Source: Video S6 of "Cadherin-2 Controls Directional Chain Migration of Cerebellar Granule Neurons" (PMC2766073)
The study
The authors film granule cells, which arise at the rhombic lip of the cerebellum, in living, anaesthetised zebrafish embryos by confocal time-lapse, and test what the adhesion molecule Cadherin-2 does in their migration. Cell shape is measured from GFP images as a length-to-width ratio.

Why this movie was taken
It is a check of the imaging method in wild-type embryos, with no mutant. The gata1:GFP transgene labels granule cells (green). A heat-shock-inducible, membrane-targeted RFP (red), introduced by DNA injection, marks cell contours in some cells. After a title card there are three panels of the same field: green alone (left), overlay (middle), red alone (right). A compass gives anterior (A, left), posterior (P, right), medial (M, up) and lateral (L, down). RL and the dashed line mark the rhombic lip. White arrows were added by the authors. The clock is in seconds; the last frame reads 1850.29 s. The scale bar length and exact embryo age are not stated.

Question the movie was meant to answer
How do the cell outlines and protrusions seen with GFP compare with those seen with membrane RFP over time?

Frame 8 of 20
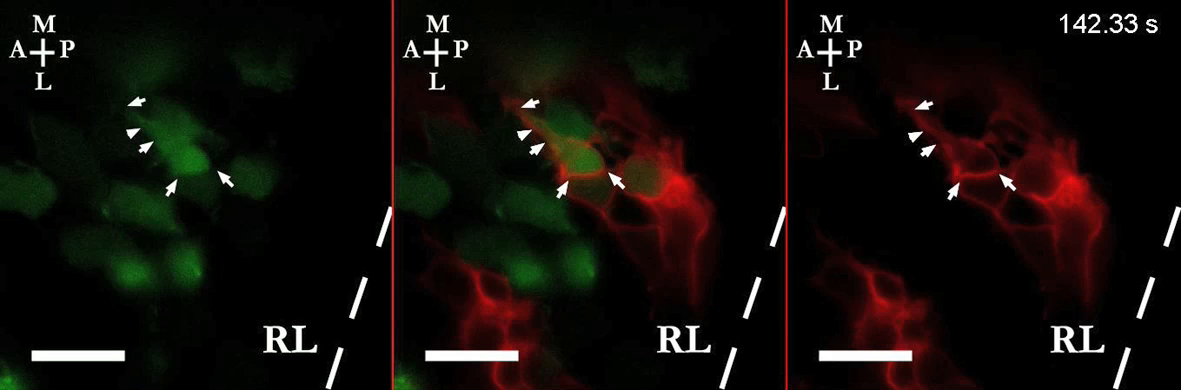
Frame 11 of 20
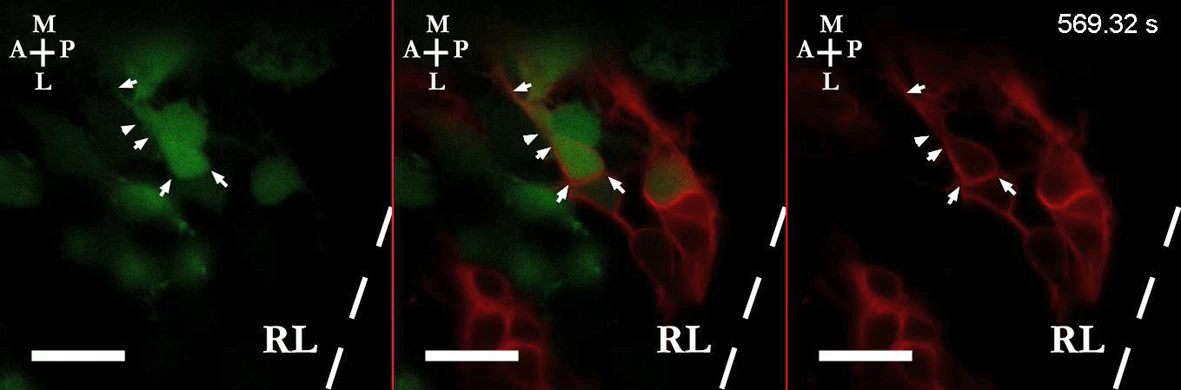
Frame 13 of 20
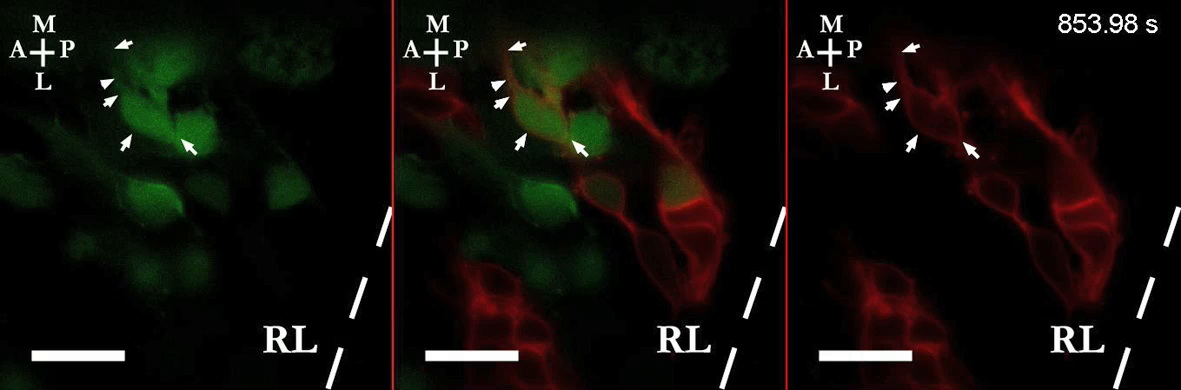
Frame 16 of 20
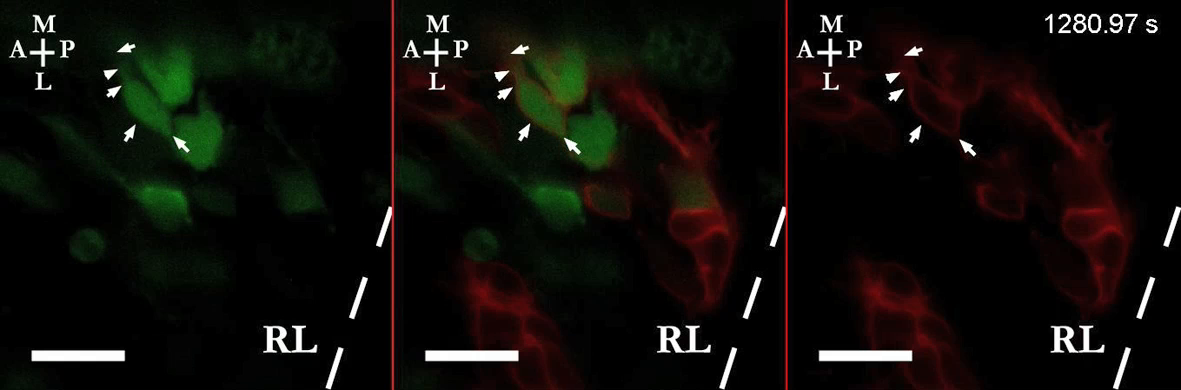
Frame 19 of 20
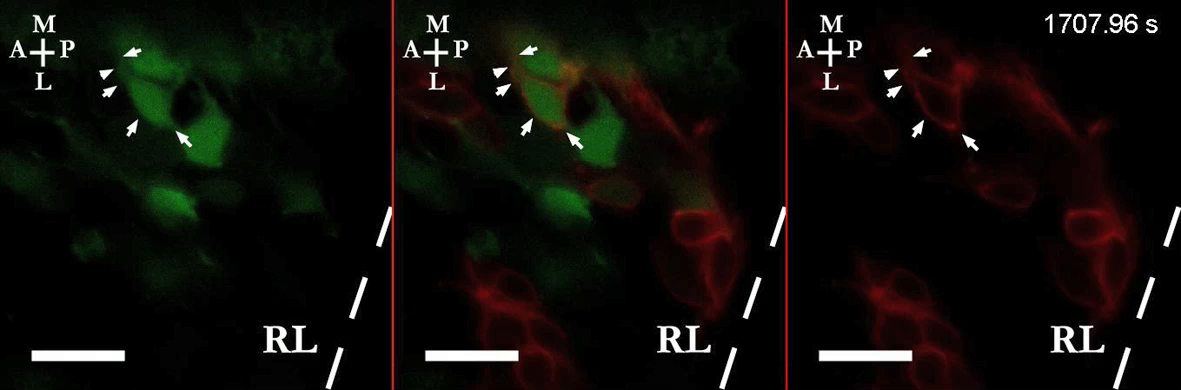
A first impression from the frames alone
Two touching granule cells turn about each other by roughly 90 degrees within one 142 s interval. At 569 s the pair is stacked with the unarrowed cell medial. At 712 s the two lie side by side, with the arrowed cell anterior. The arrowed soma moves anteromedially by about half a scale bar, while the neighbour shifts a smaller distance posterolaterally, and they stay in contact. The notes describe sliding past with selective contact remodelling. The opposed displacements also fit a paired rotation or place exchange, in which one cell pushes or pulls against the other. If so, a neighbouring granule cell could serve as a traction substrate and be displaced backwards. Tissue drift toward the lip could explain part of the neighbour's shift, and one interval hides the path taken.

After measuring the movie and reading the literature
One young neuron steps past its drifting neighbour
In one pair of touching granule cells in a zebrafish embryo, the cells change from stacked to side by side within 142 seconds, mostly because one cell steps past the other, while the second keeps up the slow drift it already had.

What could not be tested comes first: there is no depth information, no sampling faster than 142 s, no force measurement and no mutant version of this event. Everything below concerns one pair and one event in the image plane.

The first reader saw two touching granule cells go from stacked to side by side in one interval, and suggested that they turn about each other, one pushing the other backwards. The rearrangement is real (1 of 1). A paired turn is not supported.

Membrane RFP makes identity safe: one cell keeps its red ring, the other has little red, before and after. The line joining the somata is at 97-105 degrees in frames 9-11, about zero in frame 12 and near -30 degrees by frame 16. The arrowed soma travels 40 px, 0.44 of the scale bar, anteromedially. Its move alone accounts for about 85 of the 96 degrees.

The neighbour is the test. Its uncovered posterior half moved (+4.0, +0.2) px during the step, and a patch of it had moved (+3.9, +0.6) in the interval before. Its posterior edge glides at 4-6 px per frame with no jump. The next GFP cell moved (+3.9, +1.6). So the neighbour's speed did not change when the other cell stepped.

Some measurements go the other way. The neighbour's visible centre moved (+10, +6) px, although one side is covered. Its medial edge moved 5.6 px laterally. Drift is uneven: the residual is 1.4 px against the references beside it but 4-5 px against a red streak or more distant cells, and patch choice alone changes the neighbour's result by about 2.5 px. A recoil or local deformation of a few pixels, or in depth, is therefore not excluded.

The simplest account is one migratory step: the leading process already ran along the neighbour and the soma followed. That this is nucleokinesis, or that the neighbour gives traction, is inferred. Focus drift and overlap may add to the appearance.

Of five other movies opened, one, S1, shows a pair turning by a comparable angle, about 73 degrees between 24 and 60 min, but there both cells move, so the one-sided step is not repeated. The others were uninformative.

The paper states the behaviour, granule cells gliding along one another with rest and forward steps, with Fig 1G-I as example. It uses S6 and Fig 4A only to check outlines. A review describes saltatory soma steps and neighbour forces as established ideas. What remains is one measured example of known behaviour.

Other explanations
1) Paired turn with the neighbour pushed back. For: centroid shift (+10, +6) px, medial edge shift 5.6 px, residual 4-5 px against far or rear references. Against: the uncovered half moves as it did before the step, and its posterior edge does not jump. A small recoil or local deformation of up to about 5 px remains possible. About 0.08.
2) Identities swapped. Against: the RFP ring stays with one cell. Below 0.02.
3) Focus change making cells at different depths look rearranged. For: brightening and overlap. Against: the arrowed cell stays in its new place to frame 20. About 0.1 as main cause; a contribution is likely.
4) Tissue drift. It cannot produce the 40 px step, being 0-4 px and mostly posterior. It may account for most or all of the neighbour's motion.

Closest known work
Nearest: PMC2766073 (opened, the source): the same cells gliding along one another with rest and forward steps (Fig 1G-I, Video S1). What is left as new is only a measurement of one S6 pair, not a new behaviour.
PMC7490296 (opened, review): saltatory soma translocation, other neurons among the adhesive substrates, and forces from neighbouring cells in chain migration as a general idea; I saw no in vivo measurement of a recoiling neighbour in the passages read.
PMC4289176, PMC5331215, PMC11790904 (not opened): saltatory migration and soma translocation. PMC8583928 (not opened): homophilic migration, cells using each other to move.

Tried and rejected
A first watershed gave the arrowed cell's process to the neighbour; re-seeded with opened soma masks. Frames 7-8 are not used for angles because the masks fail or mix the cells. Template matching failed on the arrowed soma at the step (r 0.55-0.64) and on the faint RFP cell (r down to 0.39), so the 40 px step comes from segmentation. The neighbour's centroid was not used as its motion because it is partly covered in frame 12; it is still reported as a measurement against. In S1 some dots were missed or confused with arrowheads, so only the red/dark-red pair is quoted. The first version called the neighbour stationary after drift correction; this is narrowed to 'no change of speed at the step', because the residual depends on the reference chosen.

